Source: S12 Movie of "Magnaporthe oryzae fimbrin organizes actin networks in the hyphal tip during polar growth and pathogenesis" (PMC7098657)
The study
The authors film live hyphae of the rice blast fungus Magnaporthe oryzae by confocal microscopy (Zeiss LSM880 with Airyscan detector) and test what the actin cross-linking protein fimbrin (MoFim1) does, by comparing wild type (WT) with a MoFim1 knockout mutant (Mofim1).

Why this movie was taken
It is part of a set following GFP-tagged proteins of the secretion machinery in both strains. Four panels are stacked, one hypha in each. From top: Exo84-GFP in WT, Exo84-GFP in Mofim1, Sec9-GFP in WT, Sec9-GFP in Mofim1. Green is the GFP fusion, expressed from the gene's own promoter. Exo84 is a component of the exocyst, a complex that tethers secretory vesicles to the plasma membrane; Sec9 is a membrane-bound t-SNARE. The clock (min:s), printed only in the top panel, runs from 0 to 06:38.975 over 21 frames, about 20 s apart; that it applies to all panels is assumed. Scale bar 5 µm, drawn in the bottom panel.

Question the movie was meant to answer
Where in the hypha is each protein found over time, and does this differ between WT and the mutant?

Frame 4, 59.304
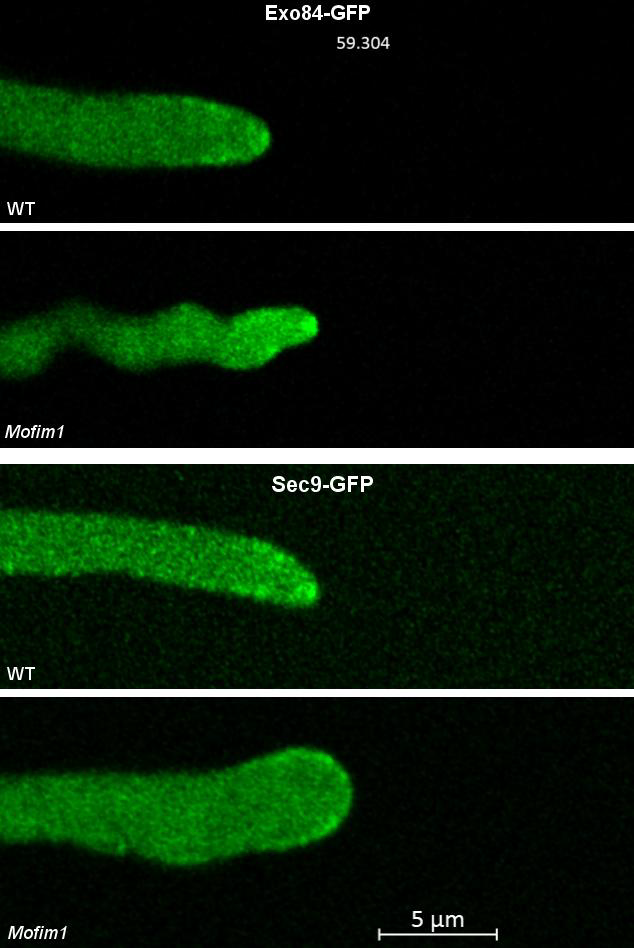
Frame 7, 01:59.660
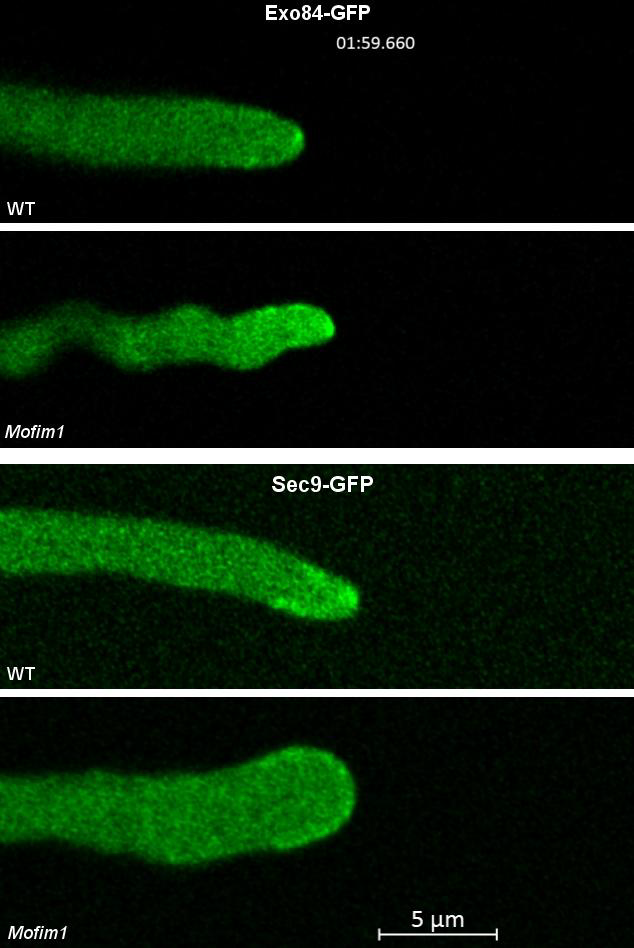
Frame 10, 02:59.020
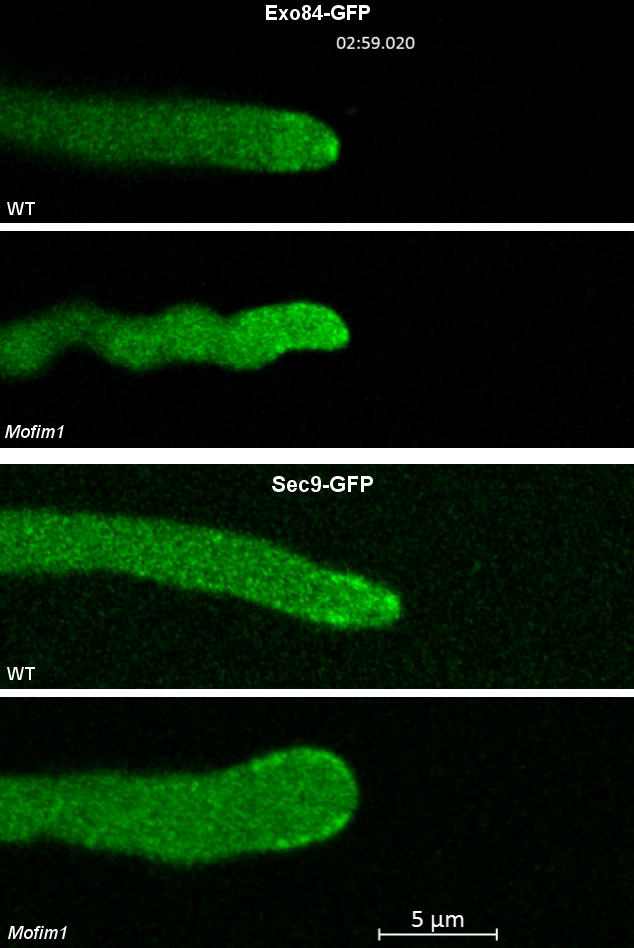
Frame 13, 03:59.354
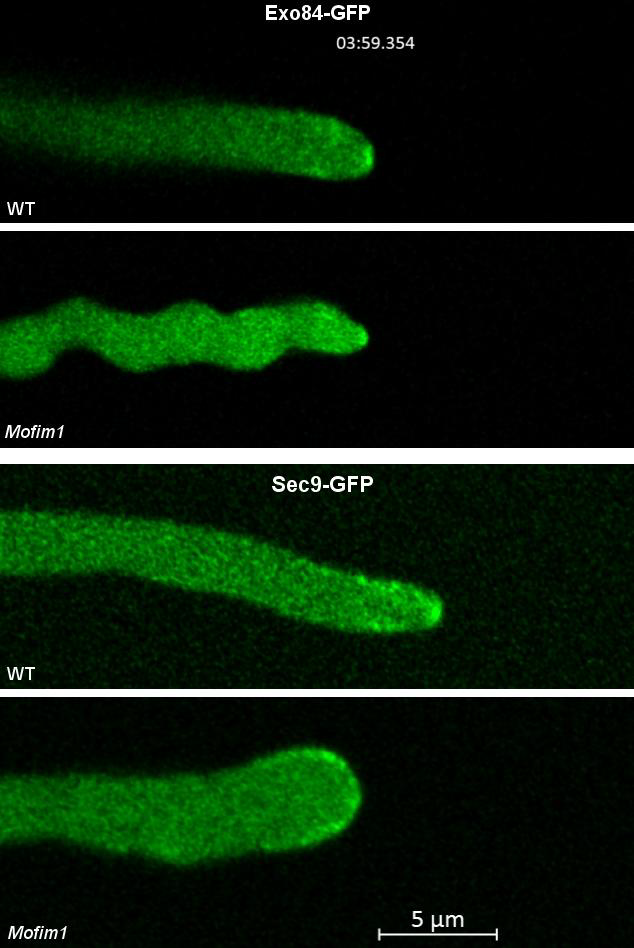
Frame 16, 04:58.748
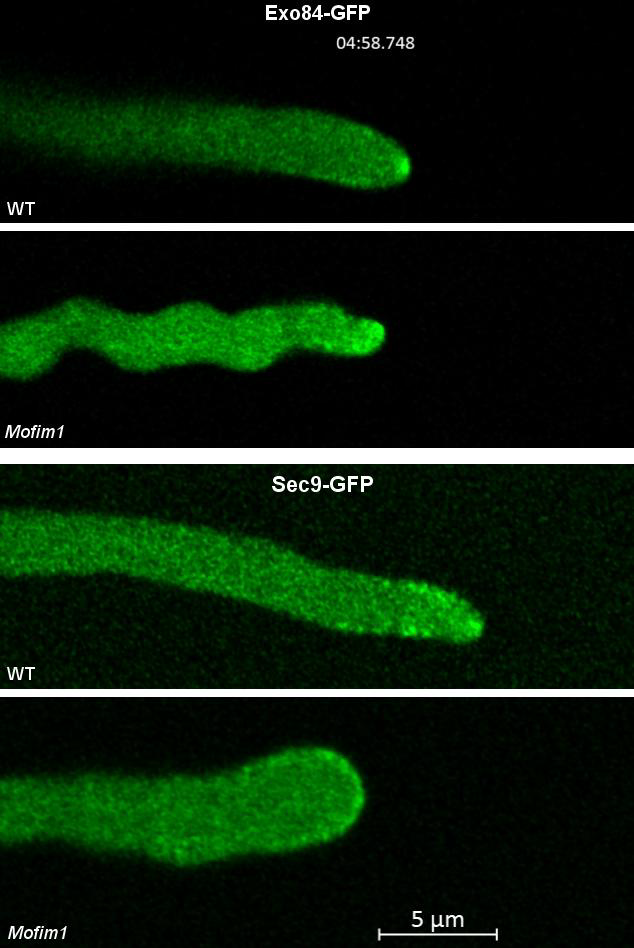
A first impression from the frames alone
The Sec9-rich flank seems to switch sides with each bend and to lie on the outer side of the turn. The notes follow Sec9 moving with the tip but not which flank dominates. Frame 3 has a bright cortical spot on the outer flank as the tip turns. In frames 6-7, as the tip levels out, the stronger signal is on the opposite flank, the outer side of that reverse bend. In frames 13-15 it is back on the first flank, where the outer side lies as the next turn starts. In frames 18-21, as the tip levels again, it is on the opposite flank. At times (frames 10 and 16) both flanks are labelled. Inference: t-SNARE retrieval or fusion may be asymmetric across the tip, either steering the bend or serving the longer outer wall. If this holds, the subapical zone takes part in directional growth. The signal is noisy, and tilt of the hypha could brighten one edge.

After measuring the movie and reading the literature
Bending hyphae may be brighter on outer side
In one wandering rice blast hypha, Sec9-GFP just behind the tip was on average a few percent brighter on the outer side of bends, but the bias is noisy, depends on how it is measured, resembles trends for other tagged proteins, and does not show that Sec9 steers growth.

Three tests this claim needs cannot be run: a second bending Sec9 wild-type hypha, a cytosolic marker in the same cell, and a z-stack. One that could be run, measuring the bend on an outline three frames later, went mostly against it.

The claim is that Sec9-GFP, a membrane t-SNARE, switches flank with each bend of a wandering Magnaporthe hypha, always to the outer side. I traced the axis in all 21 frames and compared the flanks. In the named zone there is a trend of the right sign, r=-0.47, short of significance (p=0.10 and 0.07). The outer flank is brighter in 12 of 15 clearly bent frames, by about 6%. It is not a clean switch: six frames exceed their own noise, one of them on the wrong side, and the named frames 6, 7, 14 and 15 do not. With the later outline r falls to -0.26 (p=0.29).

Closer to the tip (1-3 µm, chosen afterwards) the relation is stronger: -0.76 at 0.3-0.8 µm depth, and still -0.59 with the later outline. A phantom with symmetric signal does not reproduce it. So some bias may be real.

It is not shown to belong to Sec9 at the membrane. Cortex and interior move together (r=0.81; partial r=-0.05). Myosin5 has a similar trend (-0.50), which also vanishes with the later outline (-0.09). Lifeact shows none.

One result speaks against a pure artefact. The brightest cortical pixels favour the outer flank with the later outline in Sec9 (-0.61, p=0.03) and Exo84 (-0.47, p=0.002), same sign but not significant in Myosin5 and Sep3; dim cortical pixels do not. This is 2 of 4 wild-type hyphae, post hoc among many measures.

Seen: a weak, noisy outer-side brightness bias in one Sec9 hypha. Untested: its cause. My reading is mostly noise, outline coupling and optical or cytoplasmic unevenness (about 65%, inferred), with a minority chance of extra secretory material on the outer flank. Steering is not supported: asymmetry shows no clear lead over the bend.

The source paper describes only apical puncta and stills. The nearest paper opened is the Candida contact study, where polarity proteins shift at the apex towards the contact; pollen tube exocytosis also shifts towards the turn. A subapical outer-flank bias would be new, but these data do not establish it.

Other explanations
1. Real excess of bright secretory material on the outer flank 1-3 µm back, shared by Sec9 and Exo84 (about 22%). For: brightest cortical pixels, p<0.05 in 2 of 4 WT hyphae and same sign in 4 of 4. Against: post hoc among many bands and percentiles; Exo84 has only 6 clearly bent frames with the later outline; Myosin5 and Sep3 not significant; Lifeact none; Sec9 and Exo84 in Mofim1 none in the reader's zone.
2. Sec9-specific asymmetry that steers the bend (about 3%). Against: other fusions trend alike; no convincing lead: in the 1-3 µm deeper band r is best at lag 0 (-0.76), -0.58 when asymmetry leads by one frame and -0.37 when it lags. Against tip-trajectory turning, reader's zone gives +0.27 at lag 0 and +0.46 at +1 frame and -0.29 when asymmetry follows by two frames (untested for significance). Since the bend is measured behind the tip it was formed earlier, so asymmetry following the bend fits better (inference).
3. Sec9-specific asymmetry serving the longer outer wall, not steering (about 10%). For: Sec9 is the strongest of the tested hyphae and survives the later outline in part. Against: one hypha; similar trend in Exo84.
4. Pure outline geometry with symmetric signal: rejected by the phantom.

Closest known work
Nearest: PMC4371639 (opened). Candida hyphae touching a surface skew Spitzenkorper, polarisome and exocyst (Exo70) towards it. Same: secretion machinery sits asymmetrically during reorientation. Differs: apical, towards the contact, no t-SNARE. What would be new here: a subapical, outer-flank bias in freely wandering hyphae, not established by these data.
PMC5698331 (opened): pollen tubes shift active ROP1 and exocytosis to the side they will turn towards, before turning; opposite side, apical, plant.
PMC3365027 (opened): Neurospora coronin loss displaces the subapical collar and causes meandering; no left-right bias in the passages read.
PMC12069525 (opened) and PMC7889276 (opened): SNAREs in Trichoderma, and a collar review; no bend asymmetry in the passages read.
PMC3095309 (not opened): syntaxin SYP124 in pollen tube apical and subapical zones. PMC6613077 (not opened): Neurospora Spitzenkorper moves towards obstacles. 
No report of outer-flank Sec9 found in 8 searches of titles and abstracts.

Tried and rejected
Sweep of threshold, band and bend definition in Sec9 WT: always negative, r from -0.16 to -0.78, so size depends on choices. Time leads: none convincing. Cortical signal beyond interior: none for the mean. Symmetric phantom: geometry rejected. Later outline: weakens most measures. Bleaching and saturation: negligible. Lifeact as endocytic patch stand-in: no relation, weak test because cables dominate. Mutant nulls: weak, since the Sec9 Mofim1 hypha hardly grows. Other results against my reading: Sec9 Mofim1 phantom-corrected 1-3 µm cortex r=-0.41, p=0.05, and Snc1 WT 1-3 µm cortex with the later outline r=-0.41, p=0.03, 3/5.

